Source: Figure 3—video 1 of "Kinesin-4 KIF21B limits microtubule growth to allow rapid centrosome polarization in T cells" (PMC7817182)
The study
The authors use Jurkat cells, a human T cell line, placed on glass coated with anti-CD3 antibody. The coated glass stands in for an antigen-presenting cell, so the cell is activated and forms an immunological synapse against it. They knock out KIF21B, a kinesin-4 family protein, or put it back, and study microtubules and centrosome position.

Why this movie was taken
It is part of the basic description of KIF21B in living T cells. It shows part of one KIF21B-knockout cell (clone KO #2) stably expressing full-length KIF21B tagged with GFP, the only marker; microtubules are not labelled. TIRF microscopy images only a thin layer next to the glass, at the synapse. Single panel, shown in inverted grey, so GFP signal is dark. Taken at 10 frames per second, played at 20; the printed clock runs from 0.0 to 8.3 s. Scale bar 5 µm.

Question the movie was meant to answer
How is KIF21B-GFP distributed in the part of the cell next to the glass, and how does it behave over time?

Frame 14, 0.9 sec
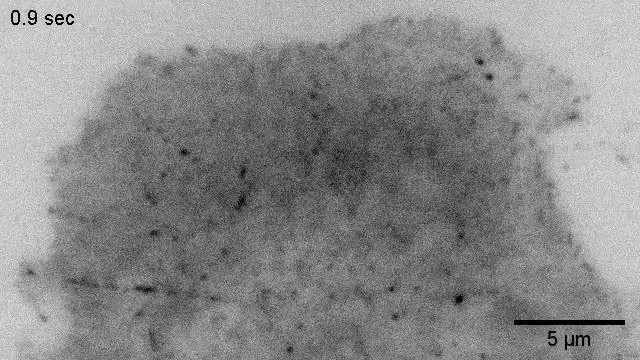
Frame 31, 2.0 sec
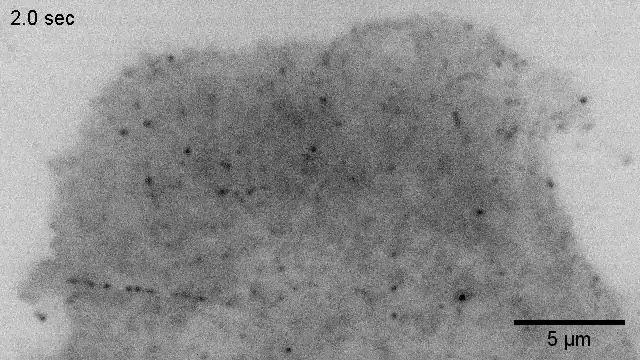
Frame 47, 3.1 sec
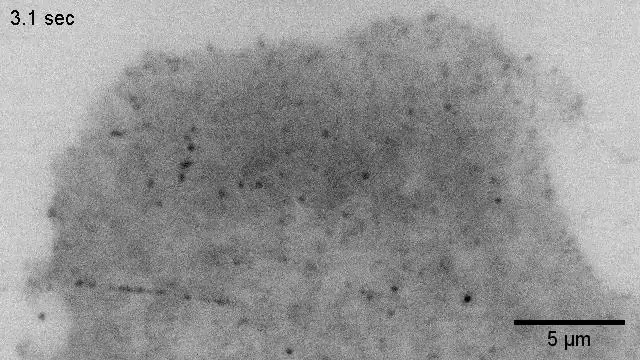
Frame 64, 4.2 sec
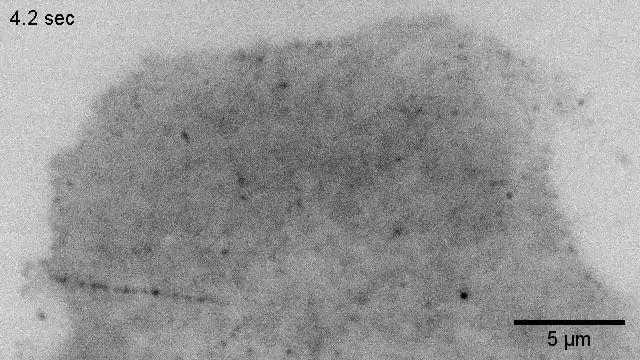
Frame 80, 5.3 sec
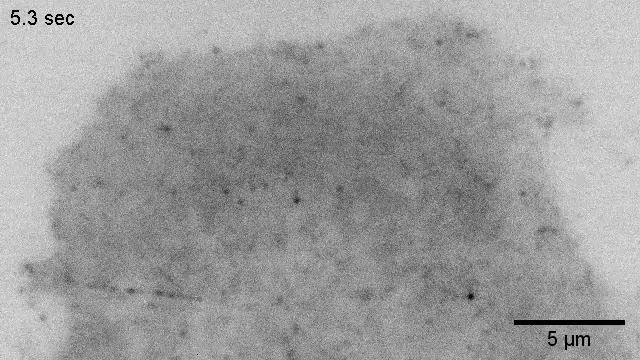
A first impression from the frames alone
Brightest KIF21B punctum creeps outward for seconds, then backs up quickly while dimming. Seen: the spot appears at full brightness at about 0.4 s and persists until about 7.7 s. It creeps unevenly toward the right margin by about 0.5 µm over roughly 5 s (about 0.1 µm/s), then backs up by about the same distance in under 1 s from about 6.9 s, dimming as it goes. Known: KIF21B walks several times faster than 0.1 µm/s, and slow growth or pausing followed by fast shrinkage is what this motor is reported to promote at plus ends. Inference: the spot could be a small motor group held on a slowly growing or paused plus end, with the reversal marking catastrophe. That would be the effect on microtubules that this single-label movie cannot show directly. Alternatives are a cluster on a buckling or dragged microtubule, or a vesicle.

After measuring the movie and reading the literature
Bright KIF21B spot pauses, then runs inward
One bright spot of the motor KIF21B in one T cell stays near one place for about 6.5 seconds, then abruptly moves about a micrometre back toward the cell interior at about the motor's usual walking speed while losing over a third of its light; what carries it cannot be seen.

The tests that would settle this, labelled tubulin or EB3 and a dynein or membrane marker, cannot be run on this single-label movie, and no other movie of the paper shows KIF21B-GFP. The cause is therefore untested. What follows concerns one spot in one cell.

Seen: after removing repeated frames, the spot appears as a diffuse patch that sharpens over about a second. It then stays within about half a micrometre until 6.9 s. The reader's slow outward creep has the right size, 0.46 µm net, but is made of two bursts, a backing episode and a standstill, and cannot be told from wandering (p = 0.21). The end is clear: 0.69 µm back in one second, against at most 0.36 µm in any earlier second, confirmed by a second tracking method to 7.9 s, about 0.8 µm. Fainter frames take it to about 1.2 µm. Brightness drops 36% at the turn; no earlier drop exceeded 19%. Drift is below 0.5 px.

Inferred: the run, 0.77-0.87 µm/s, matches the published walking speed of 0.77 ± 0.14 µm/s and 48 walkers here, 0.82 ± 0.20 µm/s. A motor group or motor-bearing cargo walking on an inward-pointing microtubule is the leading explanation, at about 40%.

The counts limit that. Only 2 of 7 walkers within 5 µm move inward, both on one line; 5 move outward. Of 17 long-paused puncta only 2 clearly pause and then run, this one included, and the other goes outward; a third lies on a crowded streak and is uncertain. No motor marks this spot's own exit path, and a faint one approaches it from the interior. Dynein-driven cargo (25%) and filament sliding (18%) stay open.

The tip reading (12%) has support: KIF21B pauses at ends and 55.7% of pauses lead to depolymerization. But it needs the motor to stay on while the tip shrinks. In vitro, catastrophe always released KIF21B, and in the source paper's one clear example the motor signal ends about when the end retreats (by eye). Speed alone does not exclude it.

The nearest paper is the source itself, which shows the spot as an unremarked dark blob in Figure 3A and plots pause then catastrophe. Neuronal KIF21B particles are already reported as often stationary and moving both ways. What remains new is one event of unknown cause: low interest.

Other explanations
1. Dynein-driven run of KIF21B-bearing cargo, about 25%. For: brightness, diffuse entry, wandering, fast inward run; vesicles with opposing motors pause and reverse (PMC10662051, abstract only). Against: no cargo marker; dynein clusters in T cells moved only 0.054 µm/s, though cargo-bound dynein may be faster.
2. Whole-microtubule sliding or buckling carrying the spot, about 18%. For: reported in these cells (stills in Figure 4D). Against: track B puncta run smoothly through 7-8 s and field drift is negligible; but nothing marks the spot's own filament, so this is not excluded.
3. First reader's reading, paused/growing plus end then a shrinking tip, about 12%. For: KIF21B pauses at ends 3.0 ± 2.7 s with longer cases, 55.7% of pauses end in depolymerization; the first half of the exit roughly retraces the creep axis; most local walkers point outward. Against: in vitro, catastrophe always released the motor and no persistent tracking of shrinking ends was seen; in the source paper's own example of pause then catastrophe (Figure 3-figure supplement 1C, 1 example, by eye) the KIF21B signal ends about when the EB3 end starts back; steady creep is not significant and is slower than EB3 comets, about 18-21 µm/min.
4. Drift, repeated frames, bleaching or tracking error, below 3%.

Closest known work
Nearest: PMC7817182, source (opened): same cells and construct; KIF21B pauses at plus ends, then catastrophe or regrowth, with EB3. Left as new: only one brighter-than-usual punctum that stays visible while moving backward, with unknown cause.
PMC5383399 (opened): KIF21B, one or few molecules, pauses ends in vitro, longer with accumulation, with short growth/shortening excursions; catastrophe always released the motor, no persistent tracking of shrinking ends. It cites Ghiretti et al. 2016 as seeing KIF21B mainly on depolymerizing ends; I did not find that paper in the open set.
PMC3782429 (opened): neuronal mCherry-KIF21B particles are often stationary (about 61%) and move both ways. Same: stationary and bidirectional particles. Differs: neurons; a pause followed by reversal of one particle was not something I found there.
PMC6261991 (opened): T-cell dynein clusters immobile or minus-endward at 0.054 µm/s; plus ends grow at about 0.28 µm/s.
PMC10662051 and PMC3965211 (abstracts only): vesicle reversals; Kif15 track switching.

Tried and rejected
Drift: rejected. Repeated frames: removed. Tracking error: path reproduced by a second method to 7.9 s. Bleaching as sole cause of the dimming: rejected, 35-50% drop at the turn against at most 19% in earlier 3-frame windows. Directed creep: not shown, p = 0.21. Pause-then-run as a common behaviour: not supported, 2 clear of 17. Locally inward-pointing microtubules as the rule: came out against, 2 of 7 walkers. Lattice past the spot: uninformative, no other motor marks it. Dimer counting: not possible, saturated display.

